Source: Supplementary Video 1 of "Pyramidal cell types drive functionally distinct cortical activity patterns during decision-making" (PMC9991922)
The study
The authors image calcium across the dorsal cortex of head-fixed mice doing an auditory decision task, and compare types of pyramidal neuron labelled genetically or by retrograde virus. Mice touch handles to start a trial, hear click sequences from left and/or right, wait through a delay, then lick one of two spouts.

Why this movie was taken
It is the example session for the nonspecific pyramidal neuron group (label "EMX example session"), an Ai93D;Emx-Cre;LSL-tTA mouse. The caption says GCaMP6s, pan-neuronal; the main text says GCaMP6f across pyramidal neurons. One panel: widefield view of both hemispheres of dorsal cortex. Colour is change in fluorescence (ΔF/F), scale -2.5 to 2.5%: red to orange is above baseline, black near zero, blue to light blue below. The paper's method corrects for blood-related signals using alternating blue and violet light, giving 15 calcium frames per second. No clock, trial markers or scale bar are visible in the supplied frames; playback speed is not stated.

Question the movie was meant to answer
How does pyramidal neuron activity vary over space and time across the dorsal cortex in a mouse during the task?

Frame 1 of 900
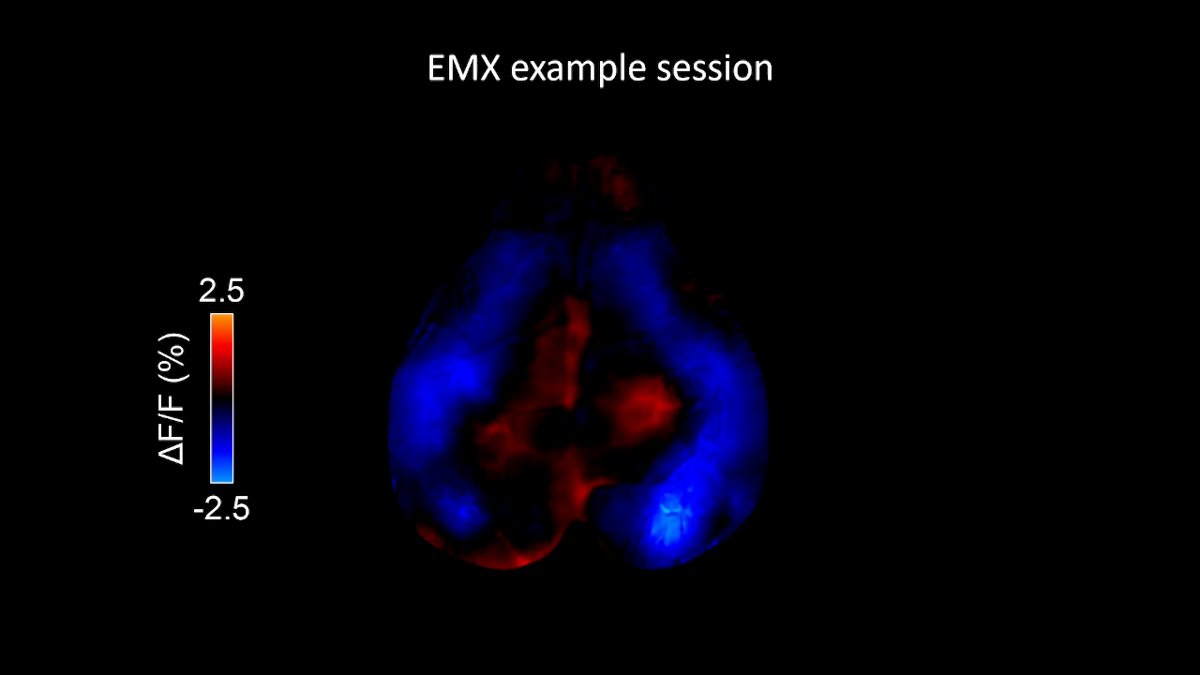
Pyramidal neurons, the excitatory output cells of the cortex, carry GCaMP here across both hemispheres, from the frontal areas, just behind a front pair of lobes that are probably olfactory bulbs, to visual and retrosplenial cortex at the back. Calcium enters these cells when they spike and when their dendrites are driven, so each point pools many cell bodies, dendrites and axons, weighted toward the upper layers. Long-range cortical, callosal and thalamic connections link these areas. The task should engage them in turn, as the mouse touches handles, hears clicks, holds a choice through the delay and licks; the experiment asks where and when pyramidal activity follows.

At this moment the cortex is split between medial and lateral territories. Activity is modestly above baseline along parts of the midline, including probable retrosplenial cortex, and in a patch in each hemisphere near the parietal or limb and trunk somatosensory areas, stronger on one side. Frontolateral and lateral somatosensory cortex lie below baseline on both sides, as does part of posterior, probably visual, cortex, most deeply in one hemisphere. Below baseline means less than the reference level, not necessarily inhibition. Signal along the midline and rear edge could include residual blood-vessel effects. Without trial markers, I cannot assign this pattern to a task phase.

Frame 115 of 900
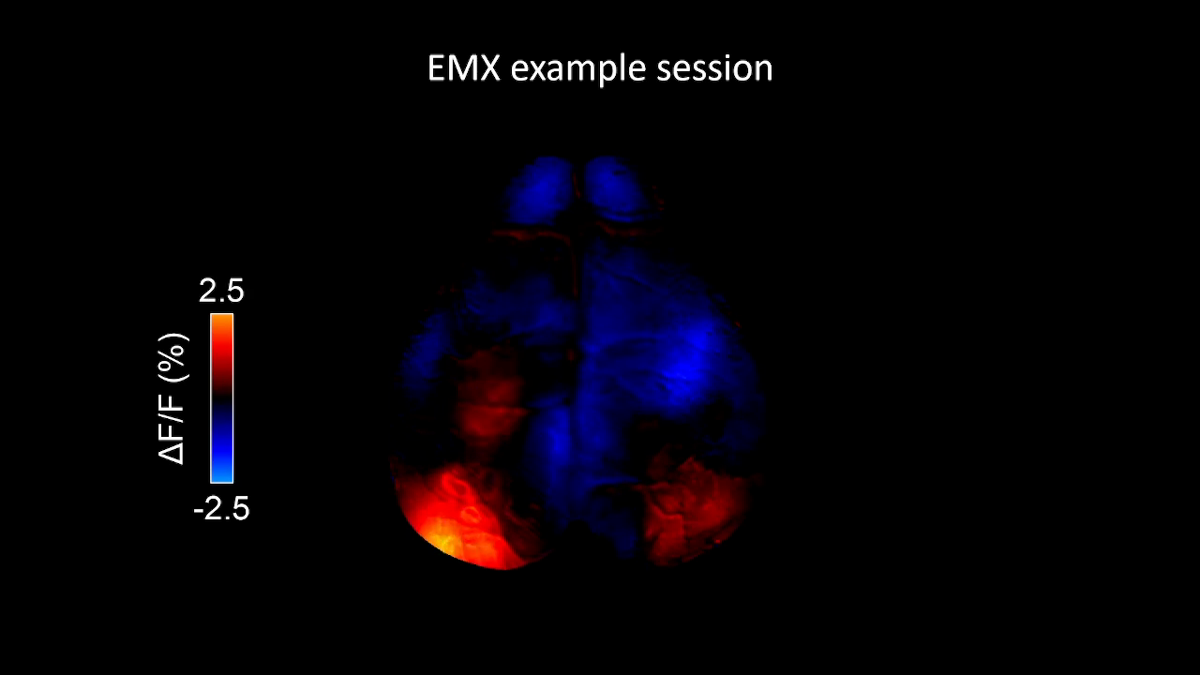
The pyramidal network passes through several widespread states rather than holding one pattern. First, visual cortex becomes active in one hemisphere, and more weakly near the rear edge of the other, while somatosensory cortex falls well below baseline on both sides. Frontal motor cortex and far-lateral (possibly face and mouth) somatosensory cortex then rise together, with visual cortex now active on both sides, while medial sensorimotor cortex stays low. Visual cortex next drops far below baseline where it had risen first, but only caudally in the other hemisphere, as retrosplenial and medial areas rise, so these regions can be driven separately. Frontal and midline activity then fades, and visual foci return on both sides around deepening limb troughs.

Between frames 105 and 107 part of this pattern is replaced at once: the far-lateral and frontal foci vanish, visual activity jumps caudally and one limb trough largely disappears. GCaMP would probably clear too slowly for this, so it is probably a join between trials, and the present visual activity, stronger in one hemisphere, need not continue the earlier state.

Shared thalamic or arousal input and callosal connections probably produce the symmetry. In other mice doing a similar task, secondary motor and mouth somatosensory cortex change activity around licking [PMC7179949], so the joint frontal and lateral rise would fit licking, but without trial markers that is a guess. The visual dips could reflect reduced excitatory drive or local inhibition. The probable bulbs stay below baseline while frontal cortex rises.

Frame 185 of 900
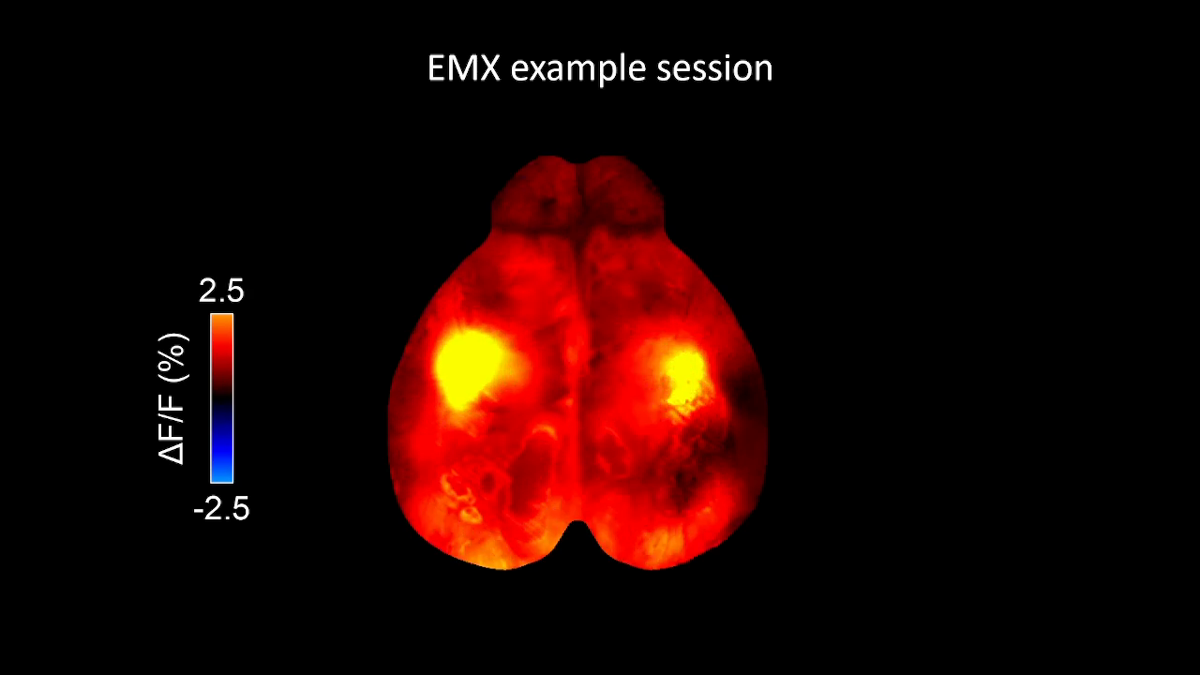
The pyramidal network swings from a widespread low to an almost cortex-wide rise, led by somatosensory cortex. The hemisphere with stronger visual activity first adds a transient patch in probable hindlimb or trunk cortex. This and visual activity then fade, and nearly all cortex falls below baseline, except for a small medial pair near posterior retrosplenial cortex. Visual cortex dips deepest.

Recovery starts in one hemisphere, in a lateral area (possibly auditory) and a small frontal spot. Probable forelimb somatosensory cortex then lights up there while the hindlimb patch stays low. Now its counterpart has caught up, and both exceed the scale amid broad elevation.

Paired forelimb activation would fit both paws gripping the handles, with touch and proprioceptive input via thalamus, but no trial marker confirms this. Arousal or movement signals probably drive the broader rise; residual blood or motion effects may add, since vessel outlines show and the bulbs brighten weakly.

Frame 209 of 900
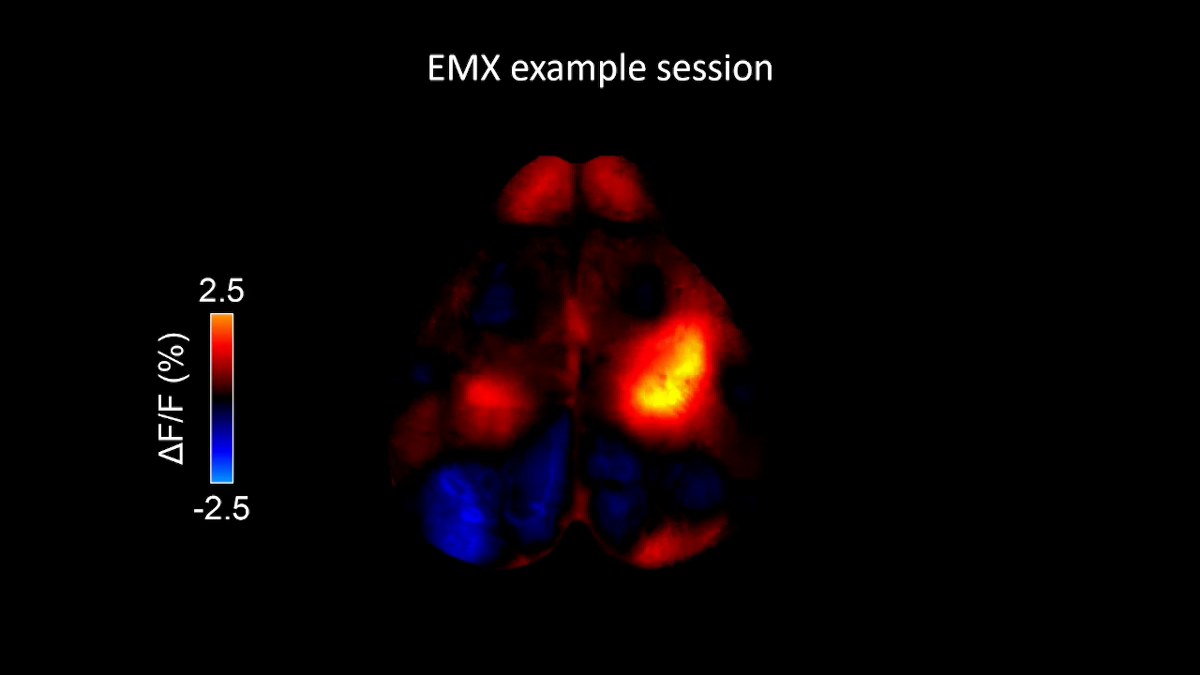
The pyramidal network loses its broad shared drive and returns to local, lopsided activity. First the lead switches: the later forelimb area expands past its counterpart and holds above scale, while the first patch shrinks and its remaining peak shifts back and inward, toward probable hindlimb or trunk cortex. Each hemisphere mainly receives the opposite paw's input, so this would fit unequal or staggered paw contact followed by a body adjustment, a guess without behaviour. The stronger patch now fades too, splitting into two peaks, probably forelimb and hindlimb territories.

Visual cortex drops first in the early-leading hemisphere, then retrosplenial cortex falls on both sides; opposite visual cortex follows later, its rear edge still active. Small paired frontal spots also dip. Falling arousal or excitatory drive, or local inhibition, could explain this; sharp vessel outlines during the decline leave residual blood effects possible.

The bulbs stay elevated as frontal cortex fades, which supports treating them separately.

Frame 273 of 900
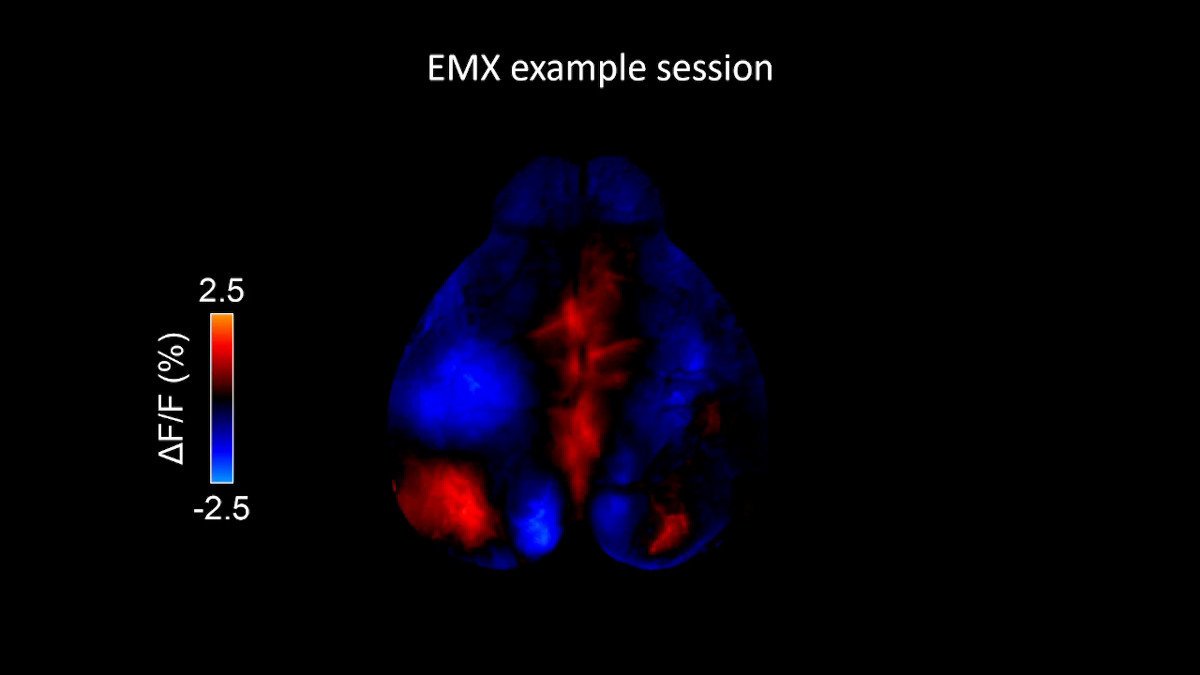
The pyramidal network resets and runs a second large wave, this time passing from limb cortex to midline and visual areas. First the somatosensory patches collapse and almost all cortex falls below baseline, most deeply in retrosplenial and visual cortex. Probable forelimb and neighbouring somatosensory areas then rebound together on both sides, with frontal motor spots. This is more balanced than the last wave and would fit a bilateral movement, still a guess. Activity next recruits medial frontal and anterior retrosplenial cortex, while lagging visual cortex in the early-leading hemisphere catches up.

Somatosensory cortex now drops below baseline, deepest in that hemisphere, whose lateral visual cortex stays high as the opposite side shrinks. A posteromedial pair, probably medial visual or posterior retrosplenial cortex, falls too. Spent excitatory drive or local inhibition could produce these troughs, but delayed blood inflow, imperfectly corrected, could deepen them; the finger-like midline branches also suggest vessels. The bulbs stay low while cortex peaks, again behaving separately.

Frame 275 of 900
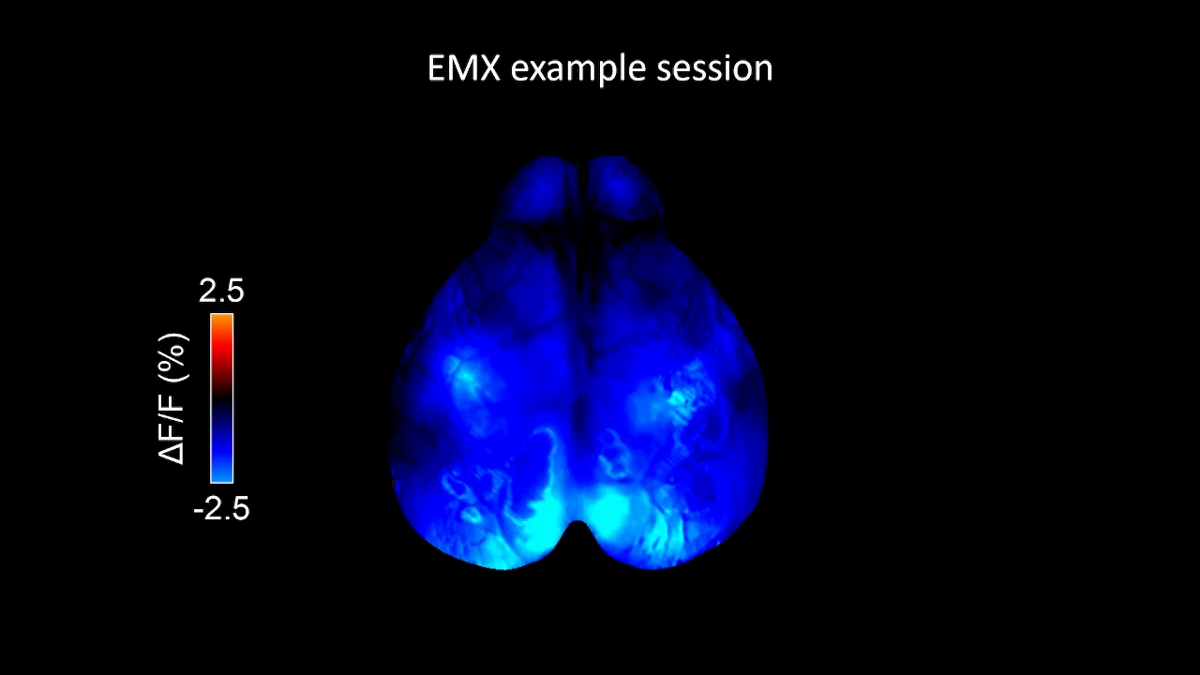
The pyramidal network's pattern is replaced within two frames, so this is probably a second join between trials rather than a neuronal collapse. The active midline and lateral visual areas go from well above baseline to well below it, and more than half of the imaged surface shifts by over 1% at once, whereas earlier continuous changes never moved more than about 3% of it that far. The new pattern is not the old one lowered by a uniform offset, because these areas fall much further than somatosensory cortex, which was already low.

Synchronous loss of thalamic or arousal drive could lower both hemispheres together. However, if these are consecutive 15-per-second samples, GCaMP, especially the 6s version, would probably clear too slowly for such a reversal. No marker confirms the join.

The new segment probably opens in its own cortex-wide low. Posteromedial retrosplenial or medial visual cortex lies beyond the scale's lower end on both sides, and probable forelimb somatosensory cortex forms a paired, shallower trough near earlier lows. The bulbs dim too, and sharp, wavy streaks mark posterior and somatosensory cortex, so residual blood or motion effects probably contribute. This is weak evidence for neuronal silencing.

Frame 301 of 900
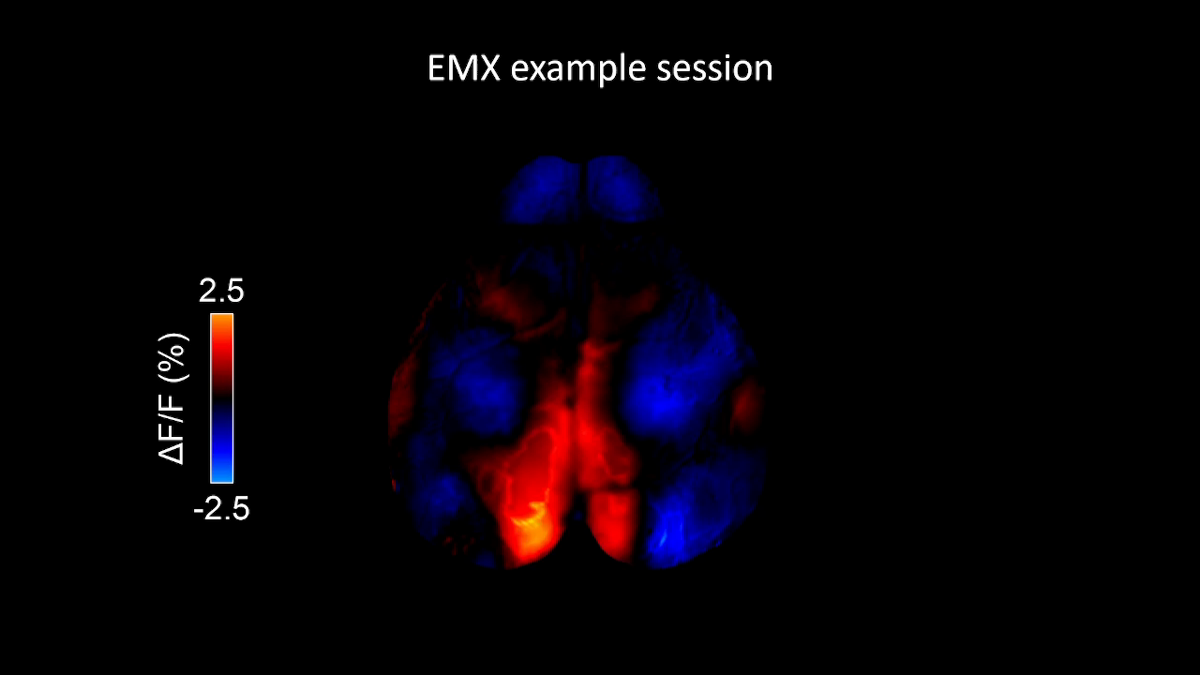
The pyramidal network climbs out of the cortex-wide low from the midline outward. Posterior retrosplenial and medial visual cortex lose their deep trough first, while a thin retrosplenial strip in one hemisphere and small far-lateral patches on both sides cross baseline. A posteromedial pair, probably medial visual cortex, then activates almost together on both sides, but climbs faster and about twice as high in the hemisphere opposite the strip. Finally a faster rise joins these foci along retrosplenial and medial frontal cortex and adds paired frontal motor patches. Limb somatosensory and lateral visual cortex recover but stay below baseline.

Shared arousal or thalamic drive, spreading through retrosplenial, visual and medial frontal connections, probably produces the last step. The bulbs barely change, arguing against a simple offset. The far-lateral patches could be auditory cortex answering clicks, or secondary somatosensory cortex; without trial markers this is a guess.

This graded, regional recovery contrasts with the abrupt drop, which again favours a join between trials there. Fine curved outlines within the active cortex still suggest residual vessel signal.

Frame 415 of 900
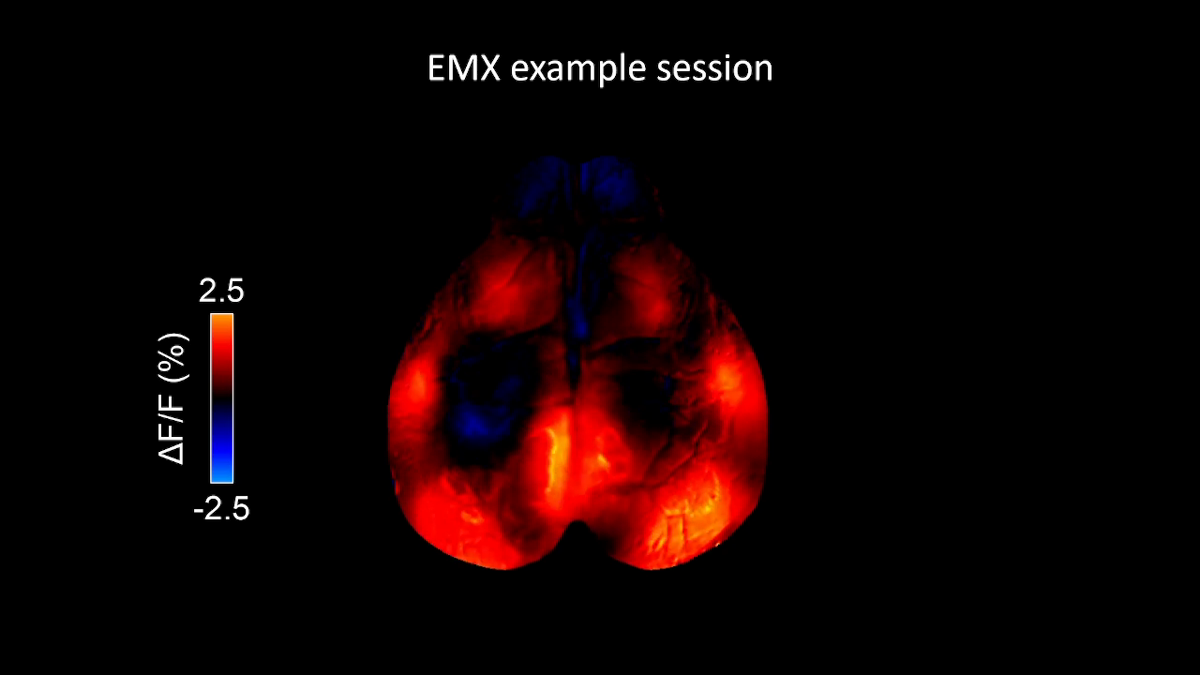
The pyramidal network runs through a cortex-wide rise dominated by limb cortex, then a cortex-wide low, and reaches a state that engages visual, retrosplenial and frontal cortex. The midline activity first spreads until nearly all cortex lies above baseline, and probable forelimb somatosensory cortex climbs from its trough on both sides, most strongly in the hemisphere whose posteromedial focus had been stronger. Midline and visual activity fades just before limb activity does. Nearly all cortex then falls, deepest in lateral visual and retrosplenial areas, with brief exceptions: one limb patch and a frontolateral pair, later a visual patch opposite. Visual cortex next surges past the scale in both hemispheres around sharply bounded limb troughs. Now retrosplenial cortex peaks, paired frontal motor and far-lateral foci join, and limb cortex nears baseline.

This resembles the frontal–lateral–visual state seen early on, so the network probably revisits a preferred configuration; orofacial movement or arousal could drive it, still a guess. The limb peak would fit paw contact or movement. The fine outlines reverse sign with nearby cortex, so they may partly be fixed features that amplify the local signal. The bulbs rise and peak with limb cortex here, so their independence from cortex is only partial.

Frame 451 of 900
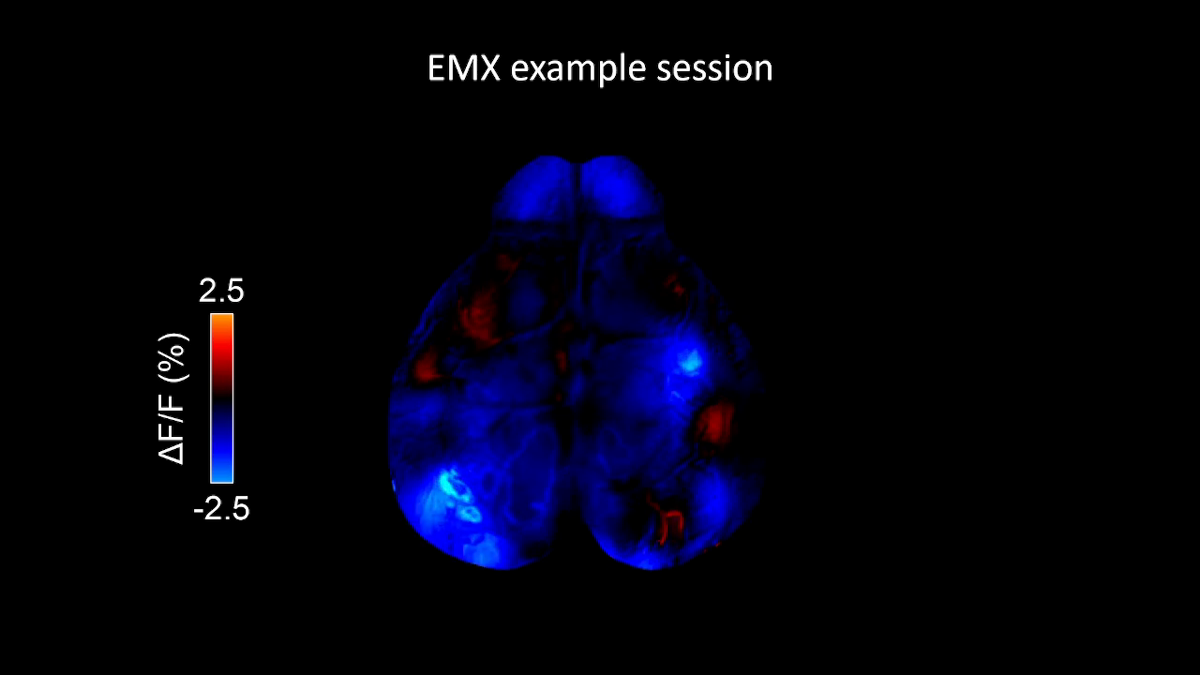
The pyramidal network recruits limb cortex into its shared high state, then loses that state piecemeal, unevenly between hemispheres. Somatosensory cortex first fills in while the paired far-lateral foci exceed the scale and retrosplenial activity already wanes. Visual and far-lateral areas behind the focus then fall in one hemisphere, while opposite visual cortex holds a shrinking peak and the midline lingers. That opposite hemisphere instead opens a sharp somatosensory trough just medial to its former far-lateral focus, probably in face or forelimb territory. Nearly all cortex ends below baseline, sparing a frontolateral strip and far-lateral spot on one side and a more posterior lateral, possibly auditory, patch on the other.

This staggered decline suggests loss of separate sensory or movement-related inputs more than one global switch, though falling arousal may add. Local inhibition or delayed blood inflow could deepen the troughs.

Correction: fine outlines do not merely amplify local signal, since a vessel-like bracket stays positive after neighbouring visual cortex reaches baseline.

